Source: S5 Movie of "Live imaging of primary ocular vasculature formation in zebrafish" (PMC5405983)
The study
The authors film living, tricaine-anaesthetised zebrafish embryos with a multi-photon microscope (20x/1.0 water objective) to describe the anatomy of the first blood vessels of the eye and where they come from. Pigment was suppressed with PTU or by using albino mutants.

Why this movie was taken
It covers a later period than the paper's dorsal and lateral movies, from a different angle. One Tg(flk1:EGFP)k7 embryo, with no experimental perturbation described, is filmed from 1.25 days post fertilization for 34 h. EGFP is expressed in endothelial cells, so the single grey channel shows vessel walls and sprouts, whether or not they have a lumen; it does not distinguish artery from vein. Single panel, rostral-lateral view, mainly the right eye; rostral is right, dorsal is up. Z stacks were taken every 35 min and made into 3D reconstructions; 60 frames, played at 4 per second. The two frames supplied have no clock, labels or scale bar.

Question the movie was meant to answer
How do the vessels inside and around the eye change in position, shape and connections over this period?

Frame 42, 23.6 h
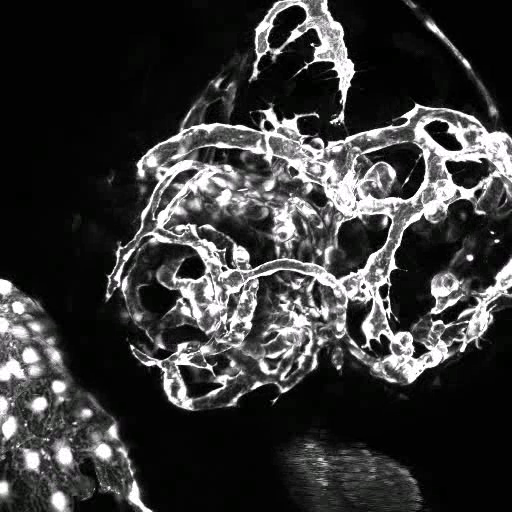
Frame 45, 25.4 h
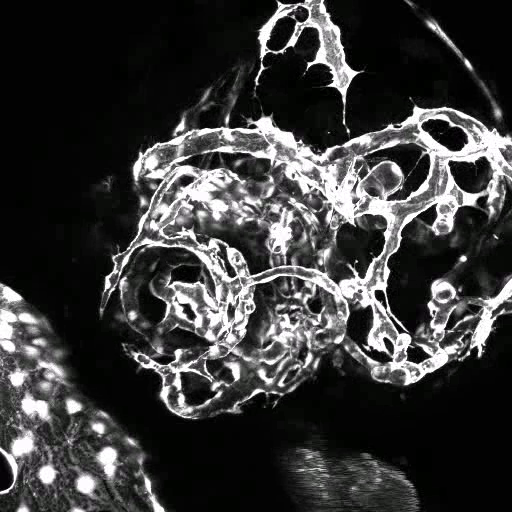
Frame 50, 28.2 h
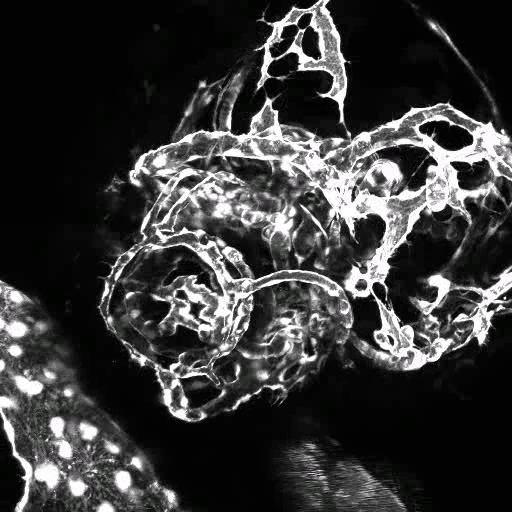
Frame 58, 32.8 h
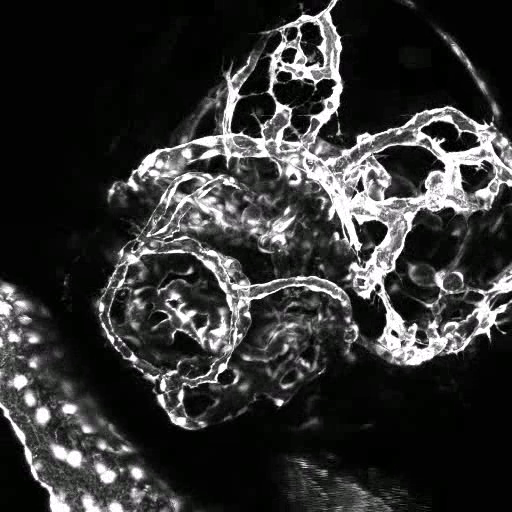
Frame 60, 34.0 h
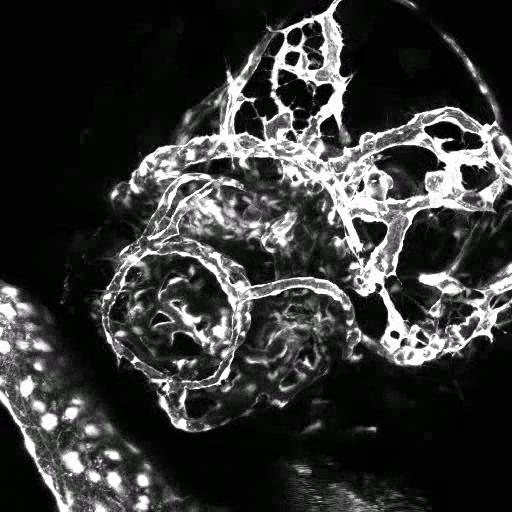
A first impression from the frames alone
Possible regrowth of a vessel along the route of the pruned dorsal carotid link. Frames: the dorsal link to the nasal radial vessel is lost by about 11.5 h, leaving a filopodial fan under the trunk. After about 23 h a bright spiky bundle at nearly the same place points ventrally. By 31.7-34.0 h it is a long, straight, stout bundle ending close to the lower interocular vessel and the nasal elbow. Known: pruning of this dorsal link is described. Inference: the route may be re-used for a second connection to a different partner, so the pruning may not be final. Depth overlap could also place a new brain or orbital vessel on the old path.

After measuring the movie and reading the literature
Late sprout descends near a pruned eye artery
In one zebrafish eye, about half a day after a short artery link is lost, a new blood-vessel sprout grows down from nearly the same spot, but in the image it reaches a different vessel rather than rebuilding the lost link.

What cannot be tested comes first: there are no z stacks, no cell tracking, no flow signal, and no other movie of this age. Everything below is one sprout in one embryo, in projection.

At the start the artery called the cranial division (CrDI) runs up the nasal edge of the eye to the large dorsal trunk. When the nasal ciliary artery (NCA) joins it, its upper part thins and breaks at about 11-11.5 h, near 41 hpf, leaving a tapering stub. This is known: Kochhan et al. describe this pruning, with collapse at 40 hpf.

The later bundle is real. From frame 43 (about 24 h) a blind-ended spiky sprout descends from crowded tissue beneath the trunk. Its tip advances 2.1-2.2 px per frame at three thresholds (R2 0.95-0.98; 1 of 14 steps backward), and the dark gap ahead closes from 40 px to none. Display changes at frames 37-38 and 45 blur its first appearance.

What does it meet? At frame 60 the brightest path to a ring-like knot at the lower end of the diagonal rostral vessel never falls below 165 grey levels; to the NCA it falls to 35. But this contrast exists only in the last three frames; at frames 48-56 the test did not favour the knot. The knot was also joined to the NCA in projection at frame 48 (150). So 'different partner' describes the end state, not the history.

The course slopes rostrally, while the lost link was near vertical. The bundle matches the deep-slice S6 movie poorly (r 0.01-0.12), as do other superficial vessels, and the old CrDI is likewise absent there. This weighs against the deep link marked by asterisks in Fig 8, though S6 signal on the bundle modestly exceeds its flanks in frames 57-60.

The best reading is ordinary angiogenesis: a late sprout closing a rostral, perhaps perinasal, loop (about 60%). Re-use of the old stub by its own cells gets 20%: the root is close, but other vessels overlap it meanwhile. S1 shows a link on both sides from trunk root to rostral arch in another embryo, but a day earlier, so it is not a repeat.

The source paper shows the bundle in Fig 7K and appears to draw it, unlabelled, in Fig 7L; the passages read do not discuss it, and S1 Fig stops at 1.5 dpf. What remains new is a later sprout near the pruned link in a single embryo. 'Pruning may not be final' is not shown.

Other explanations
(1) True re-use of the pruned CrDI stub by its own cells (about 20%). For: same root area, bright processes persist there, both poorly matched in S6, knot earlier touching the NCA in projection. Against: about 12-13 h between loss and clear descent, overlapping plexus and brain vessels at the root in frames 28-42, different slope, no tracking. (2) The paper's new connection from the dorsal PMBC branch to the aCAC beneath the CrDI (Fig 8 asterisks) (about 8%). For: same projected region; late S6 signal modestly above flanks. Against: already present at 05:50 in Fig 8C,D and drawn deep; poor texture match. (3) Rostral edge of the choroidal plexus, several sprouts overlapping (about 6%). For: fibrous parallel look. Against: crosses dark space outside the plexus. (4) Projection overlap, non-vascular fibres such as muscle, or display artefact (about 6%). For: display steps at frames 37-38 and 45. Against: steady advance at three thresholds, vessel-like brightness and filopodia. A lymphatic identity cannot be tested with this marker; the passages read in PMC10129328 describe other sites.

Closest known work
Nearest: PMC3795766 (Kochhan 2013, opened). Same: reproducible pruning of the dorsal CrDI after the NCA joins it, lumen collapse at 40 hpf, as seen here at about 41 hpf. Differs: filmed 32-48 hpf, so it stops before this sprout; no regrowth in the passages read. Left as new: only the later sprout from the same region, in one embryo. PMC5405983 (source, opened): draws the bundle unlabelled; describes a deeper connection beneath the CrDI. PMC4406013 (Kaufman 2015, opened): NRV (= NCA) joins CrDI at 31-33 hpf; no later rostral sprout in passages read. PMC3419171 (opened by keyword only): midbrain pruning; my words found no regrowth passage. PMC10129328 (opened): facial lymphatics elsewhere. Isogai 2001 atlas was not read and may name the vessel.

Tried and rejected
S6 as a plane test: S6 is heavily saturated (15-17% of pixels), so local correlations were used; the first run failed on an edge box and was repeated. A mirror bundle on the left eye: bright masses near (440,190) are confounded by rostral-arch vessels, not counted. S1's link on both sides (one side from about frame 52, both by 62) is a day earlier and viewed dorsally, not counted. S3 is saturated and ends too early. Partner test at frames 48-56 did not separate knot from NCA. Searches for olfactory-region vessels, regrowth after pruning and facial lymphatics gave no direct match.

